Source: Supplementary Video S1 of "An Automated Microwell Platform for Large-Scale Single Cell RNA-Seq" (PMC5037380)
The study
The authors build an automated device for single-cell RNA sequencing. Cells and barcoded mRNA capture beads are put into arrays of tiny wells moulded in PDMS (a clear silicone), where the cells are later lysed.

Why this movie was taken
It shows the cell-loading step, meant for samples with few cells. A cell suspension is put in the flow channel above the wells, and a syringe pump alternates between infusion and withdrawal with stops in between (1 minute in the written protocol). The view is a single panel: a bright-field image of the array with green overlaid. The round outlines are cylindrical microwells, 50 µm wide, 58 µm deep and 75 µm centre to centre. The green is probably Calcein AM, the live-cell stain in the paper's methods; neither the stain nor the cell line is stated for this movie (the paper uses TS543 human glioma, U87 human glioma and mouse 3T3 cells). Playback is 10 times real time; no clock is printed. Scale bar 50 µm.

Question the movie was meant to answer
How do suspended cells behave over the well array during repeated rounds of flow, and where do they end up?

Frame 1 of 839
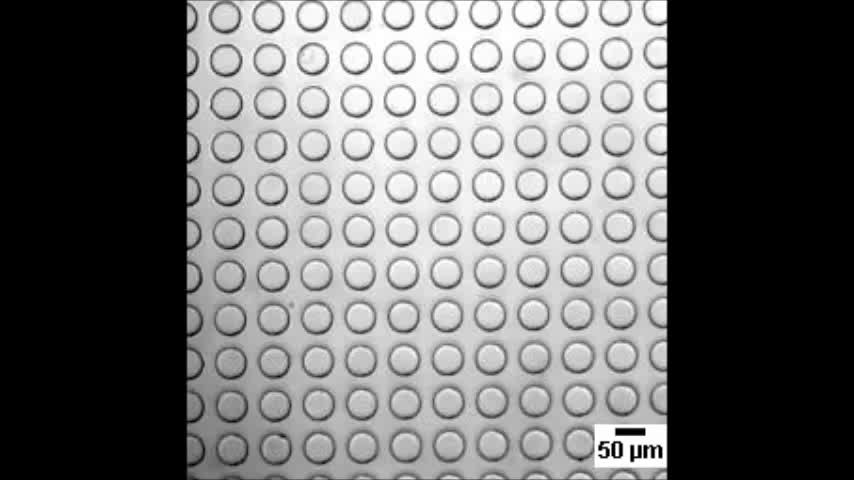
The system is a suspension of living mammalian cells and the microwells meant to trap them singly before lysis. Suspended cells of this kind are typically round, 10 to 20 µm across and slightly denser than medium, so flow carries them along the channel and they sink when it stops. A cell that drops into a 58 µm deep well should be sheltered from the current above, while one that lands on the PDMS between wells stays exposed and can be swept on. From the stated dimensions, well mouths cover only about 35% of the floor, so a single settling step should miss most cells; alternating infusion and withdrawal gives the missed cells further chances. The movie tests whether that happens. If the label is Calcein AM, esterases in live cells convert it to a fluorescent product that an intact membrane retains, so signal marks viable cells.

At this point the array appears to be waiting for cells: no labelled cell is visible in the wells, on the ledges or in the fluid above. One well near the top holds a faint smudge without label, probably debris, though an unstained or dead cell cannot be excluded. A single frame cannot show whether fluid is moving.

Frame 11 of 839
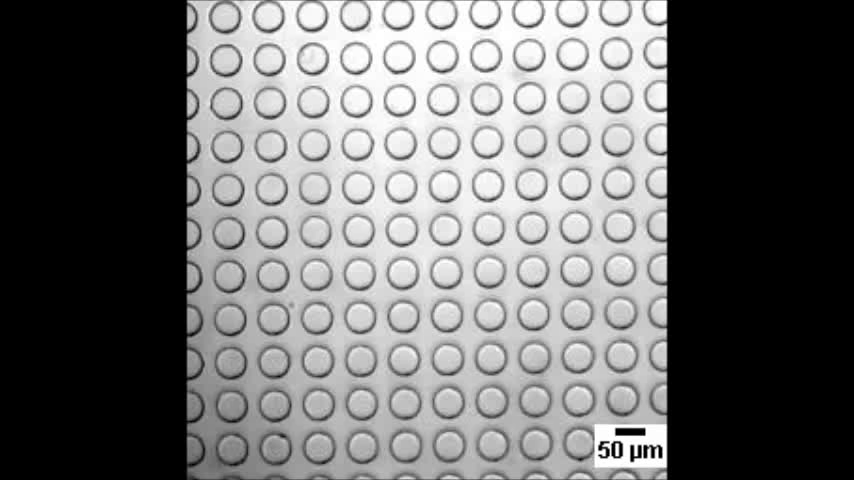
No cell has reached this part of the array yet: wells, ledges and the fluid above them all look as they did at the start. The interval is only ten frames, so at ten-times playback it probably spans a few seconds of real time, and the simplest reading is that the suspension's leading edge is still upstream.

The absence of cells does not tell us whether the medium is moving, because clear fluid without particles gives no sign of flow. The pale smudge in the upper well and the small speck on a ledge both hold their places, which fits material resting in or stuck to the PDMS, though it would also fit still fluid. The picture is pure grey bright-field with no fluorescence shown, so the lack of label on the smudge cannot say whether it is debris or a cell. This stretch therefore serves as the empty baseline: cell-sized bodies seen in these wells later must have arrived during loading.

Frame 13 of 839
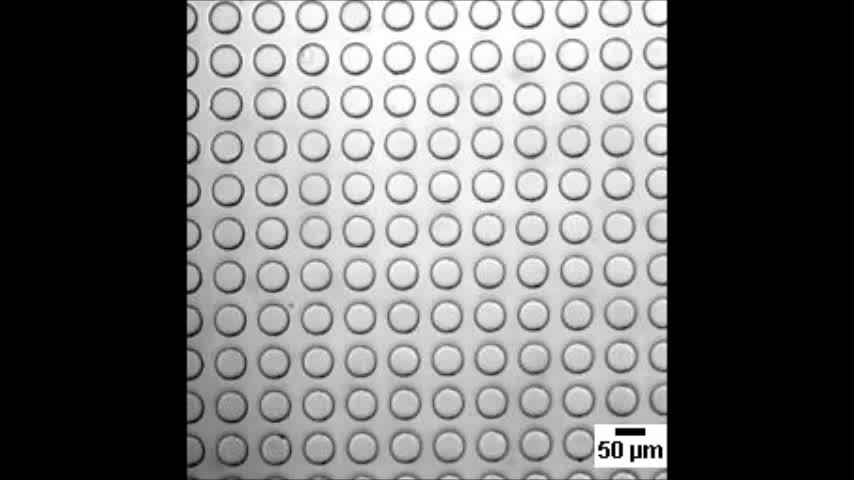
The array is still waiting for cells: over these two frames no labelled cell enters the fluid above the wells, settles on a ledge or drops into a well. The unlabelled smudge in the upper well and the speck on the ledge keep their places, and the slight differences in shading inside the wells are no larger than frame-to-frame flicker, so they are not evidence of arriving cells.

Two frames at ten-times playback probably cover a second or so of real time, too short for this absence to say much. The suspension may still be upstream, or it may be so dilute, as expected for a method aimed at samples with few cells, that none happens to be crossing this field. The empty baseline therefore stands, and whether the medium is moving remains unknown.

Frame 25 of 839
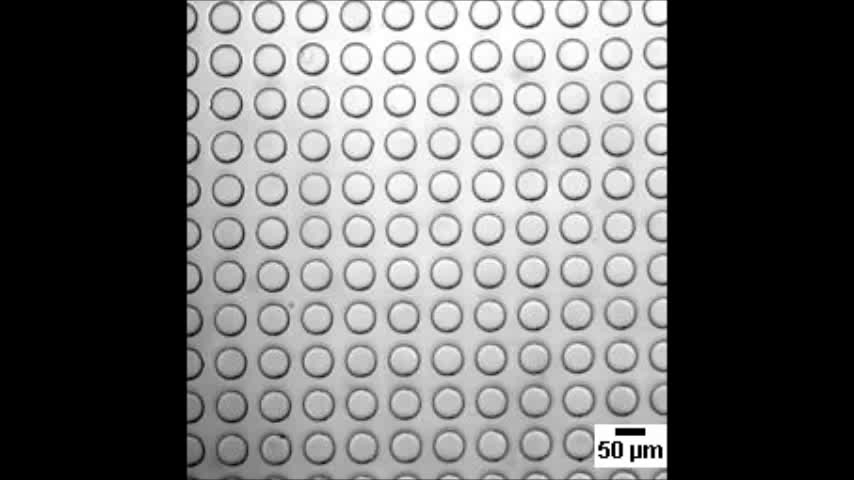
The array is still empty of cells: no cell-sized body crosses the fluid, lands on a ledge or drops into a well during these twelve frames, and the faint changes in shading come and go like flicker. The smudge in the upper well and the speck on the ledge again stay put, which fits material resting on or stuck to the PDMS. As only a grey bright-field picture is shown, their lack of label cannot separate debris from a stained cell.

The absence is firmer for settled cells than for moving ones. A cell at rest in a well or on the PDMS would stay visible by its outline from frame to frame, so none has been deposited here. A cell carried quickly by the pump could pass between frames or blur too faintly to see, so brief transits cannot be excluded. The suspension is probably still upstream or too sparse to have reached this field, and the frames still do not show whether the medium is flowing.

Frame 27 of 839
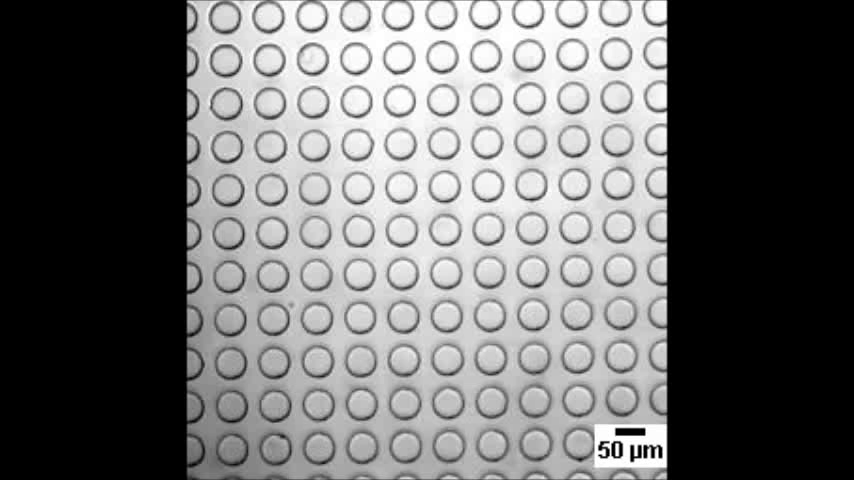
No cell has arrived over these two frames: none rests in a well, lies on the PDMS between wells or shows in the fluid above. The smudge in the upper well and the speck on the ledge have not moved, so both still read best as material resting on or stuck to the PDMS; whether the smudge is debris or a cell stays open, because no fluorescence is being displayed.

So short an interval, probably about a second of real time, adds little beyond extending the empty baseline. It remains undecided whether the suspension is still upstream, is too sparse for a cell to be passing here, or is waiting in a pump stop, when cells outside the field would be sinking where they are instead of being carried in. With no cell in view to act as a tracer, the medium could be flowing or still.

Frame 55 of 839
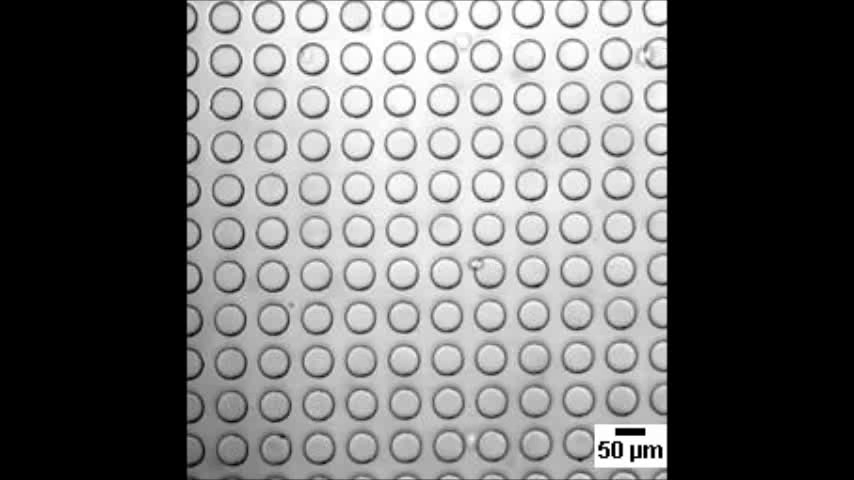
Cells have probably arrived, and the current carries them over the wells faster than they can sink in. Rounded bodies roughly cell-sized first appear at frame 43. Two keep the same spacing as they move left together by about one and a half well spacings by frame 49, fast at first (about 75 µm in two frames) and then slowing to about 20 µm in two, which points to shared flow. One leaves a well mouth and crosses the ledge to the next rim, so passing over a well is not enough for capture.

A second, stronger surge follows. By frame 51 the pair is gone and three other bodies are smeared along the flow. The central one then travels left by about 180 µm between frames 51 and 53 and about 50 µm by frame 55, so the flow comes in pulses that decay, probably steps of the pump.

Four bodies are now in view. The clearest, at a well rim, looks two-lobed and may be a doublet; one frame cannot show whether it is entering. Differences in sharpness suggest different heights in the channel. Their viability is unproven, because no fluorescence is displayed.

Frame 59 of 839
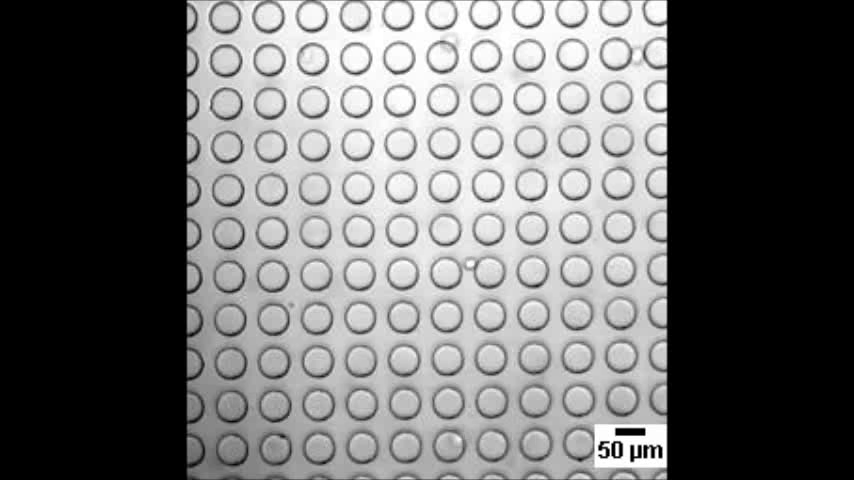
The current is still carrying the cells, but it is slowing. All four bodies drift the same way, toward the side the earlier pair was heading for, and each covers roughly half or more of its path in the first frame and the rest over the next three. That fits a pump stroke ending, though a brief fluctuation would look the same. Their total travel differs, from about 10 to 25 µm. The sharp central body moves least, probably because it rides low in the channel, where drag from the floor slows the fluid.

Where each cell lies when flow stops should matter for capture. The central one has slipped off the well rim onto the ledge, and another also lies between wells. The lowest has passed from ledge to over a well mouth, and the uppermost straddles a rim; neither is shown to have sunk in. The central body now looks single and round, so my doublet suggestion was probably the rim overlapping one cell. None shows label.

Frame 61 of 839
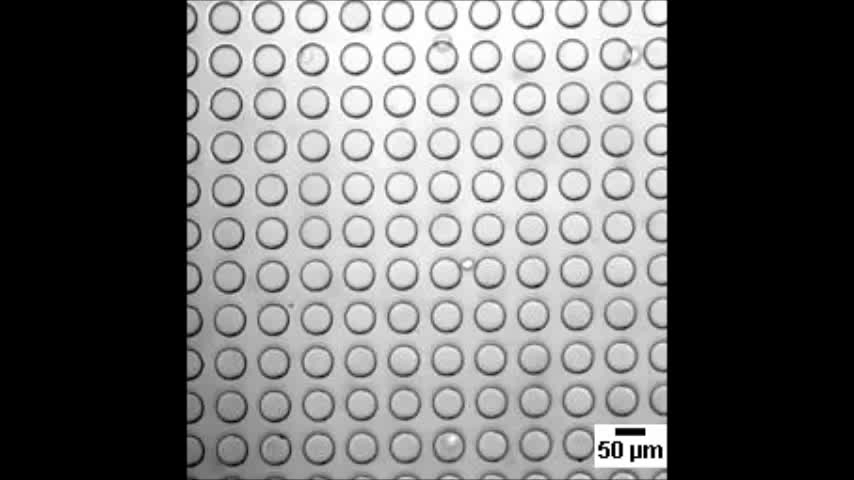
The current is still carrying all four probable cells in the same direction, as the tail of a pump stroke. They cover roughly 5 to 11 µm in these two frames, about the same pace as over the previous four. That is only a creep beside the roughly 180 µm the central body covered in two frames at the height of the surge (51 to 53), so the stroke is running down and not driving the cells at full speed. The motion looks stepwise, but this step coincides with a refresh of the whole video picture, so it is weak evidence for pulsing of the syringe pump.

The sharp central body again moves least and stays on the ledge, which supports its riding in slow fluid near the floor. The lowest body moves at least as far as the others, even though it is now over a well mouth, so it is probably still in the stream above rather than sheltered inside. The right-hand body has drifted from ledge to well rim, and the uppermost still straddles its rim. No cell is shown to be captured.

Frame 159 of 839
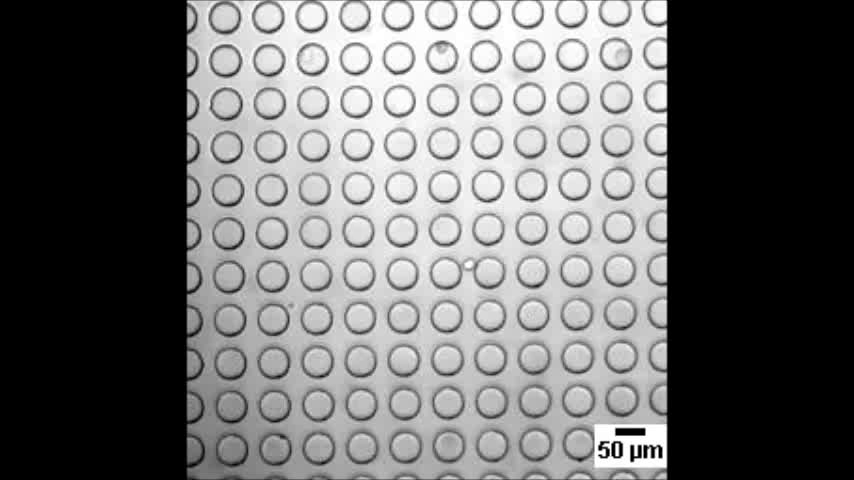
The cells are now settling out of a nearly stopped current, and three of the four have probably dropped into wells. The leftward drift first runs out, carrying the central cell about 5 µm and the others about 20 µm before it ends near frame 75. The central, uppermost and lowest cells then creep back by about 9, 14 and 17 µm, mostly between frames 100 and 121, and are almost still by about frame 126. That looks like a pump stop with slight backflow, perhaps from tubing or PDMS relaxing, though a weak reverse stroke is possible. The sharp central cell moves least both ways, as expected for one lying on the floor of the channel.

The right-hand cell crosses into its well by frame 77 and does not share the return, so it is probably already sheltered. It and the lowest cell fade to smudges as they leave focus, consistent with sinking. The uppermost cell slips inside its rim as it comes back and darkens, probably descending along the wall. The central cell stays sharp on the ledge, uncaptured and exposed to the next stroke.

These smudges resemble the one present from the start, so that one could also be a settled cell.

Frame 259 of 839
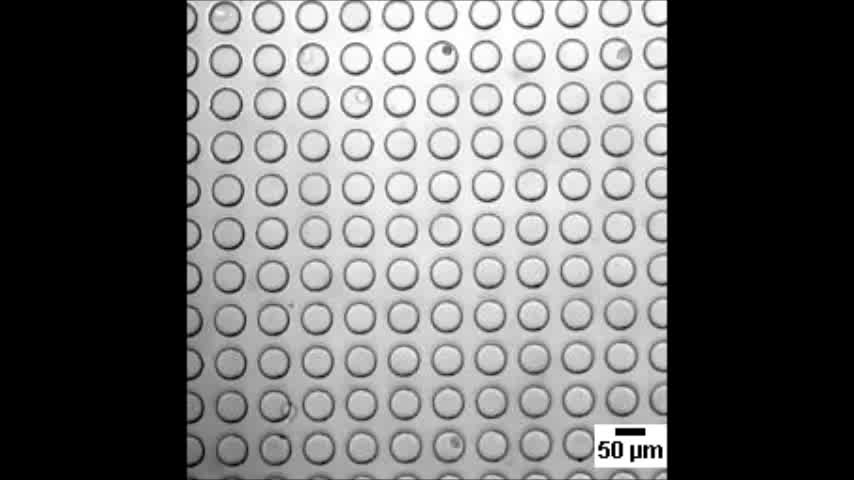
A new pump stroke sorts the cells by where they settled: the exposed cell is swept off, while the cells inside wells are kept. Up to frame 231 the medium is nearly still, and the three cells in wells become darker and more distinct, consistent with further sinking. The ledge cell is still there at frame 231 and gone by 233; its path was not caught, so its direction is unknown. In the same step the uppermost and lowest well cells shift right by about 10 µm and the right-hand cell by about 3 µm.

The same stroke brings in new probable cells, which show where the stream is going. From frame 235 to 247 all three drift left while slowing, by about 20 to 40 µm: one comes to lie over a top-row well, another over a third-row well, and a possible doublet creeps across a ledge to a rim by frame 259. The cells in the wells moved the other way, as the floor of an eddy driven by the stream above would carry them, so they were nudged but not lifted out. An unseen faster phase in the opposite direction cannot be excluded.

None of the newcomers is yet clearly captured. The original smudge stays pale, unlike the darkening settled cells, so debris regains some weight.

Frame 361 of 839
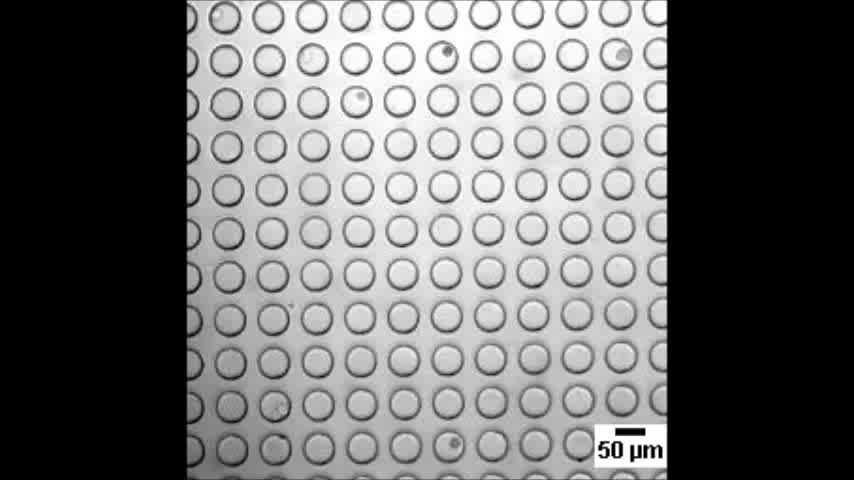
The current has nearly stopped and gravity is loading the wells again. The probable cell over the third-row well shows the clearest descent so far: it starts as a bright-centred ring, has almost vanished by frame 310, and is a dark spot from frame 327, while shifting sideways by less than its own width. Contrast reversing in this way as the cell passes through different focal heights fits sinking into the well, and it now resembles the three cells captured earlier, which hold their places.

The possible doublet crosses its rim into the tenth-row well by frame 276, then drifts further in. It still looks two-lobed and has not turned dark, so it is probably high in the well or caught near the wall. If it is two cells, that well would mix two transcriptomes under one bead's barcode.

The top-row cell and the original smudge remain pale, so neither shows this descent. No further cells arrive, and none carries label.

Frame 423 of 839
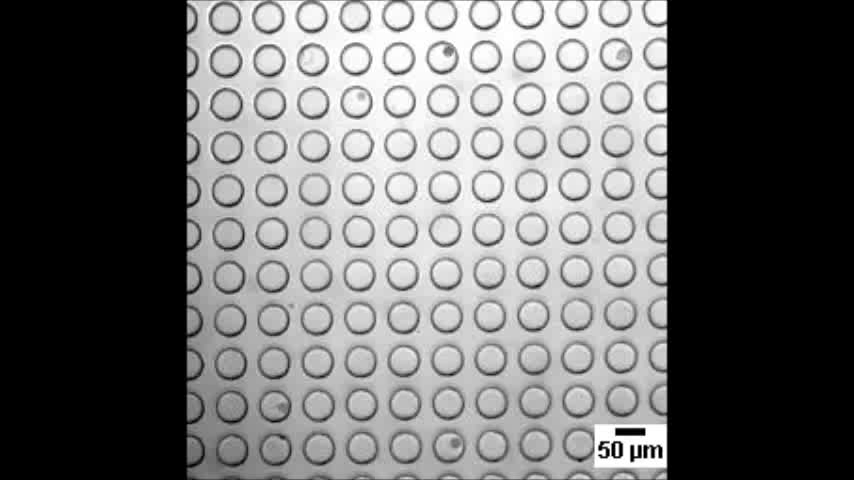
A second possible capture is followed by what is probably the next pump stroke. In the tenth-row well, the possible doublet loses its bright lobes by about frame 382 and turns into a dark spot from frame 402, with hardly any sideways movement. This is the contrast reversal seen in the third-row cell, so it has probably sunk too, only later. My idea that it was caught near the wall was at best temporary. It now looks more compact, but overlapping cells could hide each other, so one versus two remains open.

The top-row cell stays bright-centred inside its rim until frame 413 and is gone by frame 423. A sinking cell could pass through a low-contrast height, but its loss is abrupt after a long unchanged spell, so it was more likely perched high and swept out; its exit was not caught. The dark settled cells stay in their wells, suggesting depth, not just position over a mouth, secures capture. None carries label.

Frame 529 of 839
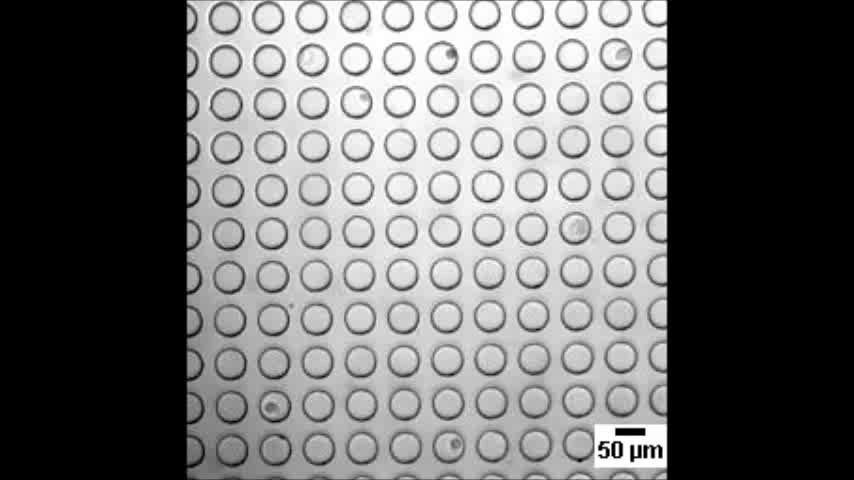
The pump stroke has delivered another probable cell, and the pause that follows lets it sink. A bright body is over one sixth-row well at frame 425, slides left across the ledge by about 45 µm as it slows, and crosses the rim of the next well by about frame 433, so it left one well mouth before entering another. It makes little further sideways movement, fades by about frame 494 and darkens by frame 529. That repeats the contrast reversal of the earlier captures, so it is probably descending. It is broad and looked two-lobed when bright, so more than one cell is possible.

All five dark cells stay in their wells through the stroke, strengthening the link between depth and retention. Between frames 423 and 425 the tenth-row cell, the latest of them to sink, shifts left by about 20 µm, the same way as the body in the stream, while three cells captured earlier move about 3 to 7 µm right, against it. An eddy turning inside each well would do this, carrying shallow cells with the stream and deep ones against it; the depths themselves are inferred from focus.

No dark spot appears in the top row, supporting the view that its cell was swept out.

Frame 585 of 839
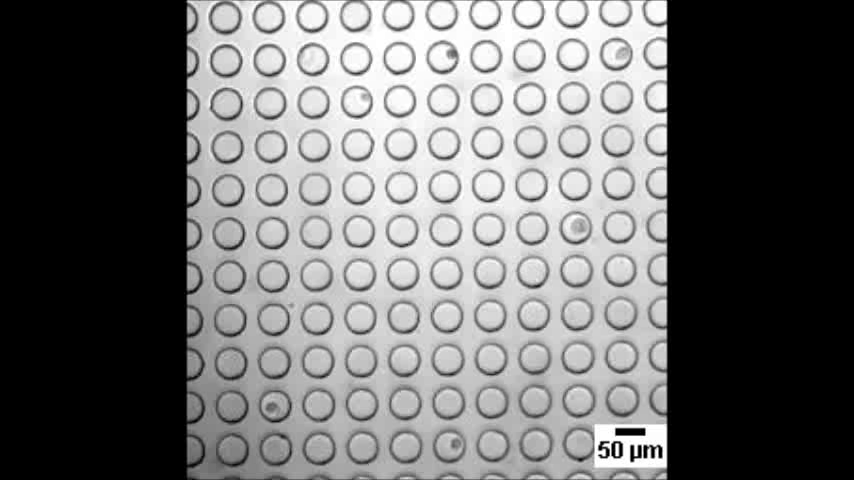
The system is still in a pause, and the sixth-row cell is finishing its descent. Within its well it turns from a faint, uneven patch into a darker, better-defined body with almost no sideways movement. That continues the contrast reversal seen in the earlier captures and fits slow sinking in still fluid, probably to the floor or close to it, though the depth cannot be read directly. It remains broader than the other settled bodies, at roughly 25 µm, so two touching cells, one large cell or residual defocus are all possible.

The five earlier captures hold their positions and look, as expected for cells that have stopped sinking and feel no stroke-driven circulation. The original smudge stays pale and unchanged, which continues to lean toward debris. No new cell enters, and none carries label, so viability stays unproven. The six probable captures occupy six different wells, with doublets unresolved.

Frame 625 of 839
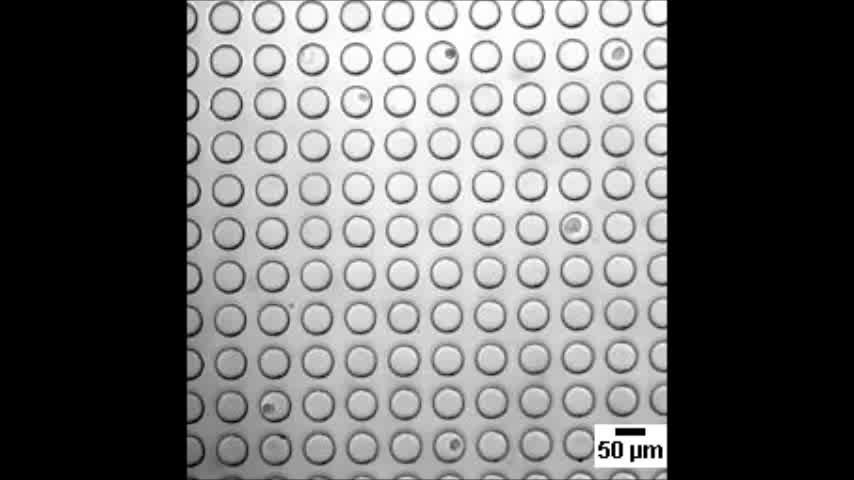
A brief burst of flow, probably the next pump stroke, has nudged the captured cells inside their wells without dislodging any. Between frames 609 and 611 the sixth-row cell shifts left by about 10 µm and the tenth-row and second-row right-hand cells by about 5 to 6 µm, while the other three move 2 µm or less. They then nearly hold their new positions, so at least the clearly shifted cells are not firmly attached.

During the previous stroke the tenth-row cell moved with the leftward stream and opposite to several deeper ones; now all clear shifts agree. The tenth- and sixth-row cells have thus probably joined the others near the well floors. Deep cells moved right when the stream was seen to run left, so their leftward shift now suggests a stream running right, the reverse of the last stroke; with no cell in the stream to trace it, that remains a guess.

The sixth-row body moves as one unit, still possibly two joined cells. The smudge and ledge speck stay fixed, favouring material stuck to PDMS. No new cell appears.

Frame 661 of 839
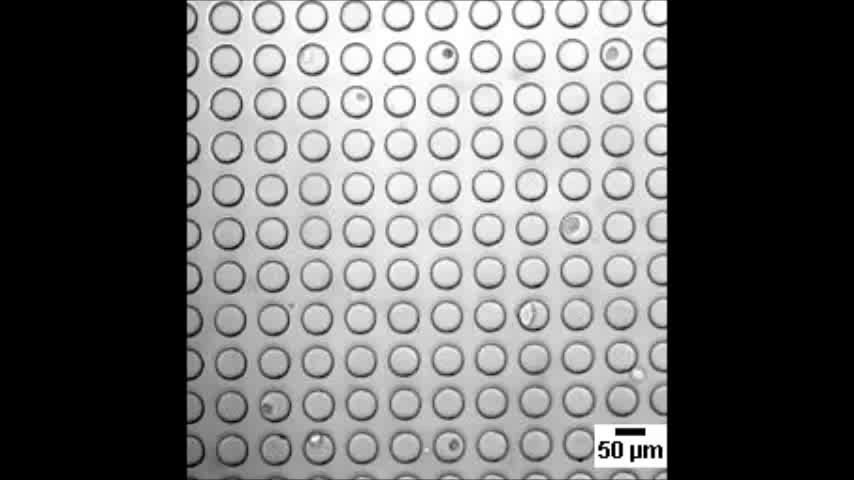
A stroke running the opposite way has delivered a new batch of probable cells, and the pause that follows lets one move into a well. Three bodies are in view at frame 627 and run right, covering about 80 to 135 µm by frame 629 before nearly stopping, whereas cells seen in the earlier strokes drifted left. They end with one straddling an eighth-row rim, one just inside an eleventh-row well, and one on a ledge near the ninth row. All six earlier captures stay in their wells but shift left by about 2 to 10 µm as the bodies arrive, against the stream; deep cells had moved right when the stream ran left. This reversal strongly supports an eddy in each well. The flow near frame 610 was probably an earlier part of this round.

From frame 631 the eighth-row body moves right by nearly 20 µm, from straddling the rim to mostly over the well. The other two newcomers creep right a few micrometres to about frame 641 and then back left by about 8 µm, probably slight backflow as the stroke relaxes. Shared flow therefore does not explain the eighth-row entry; gravity probably draws that body over the edge. Its broad, ringed outline could be a large cell, a cluster or a defocused cell. It has not darkened, so full descent is unproven. The ledge body remains exposed.

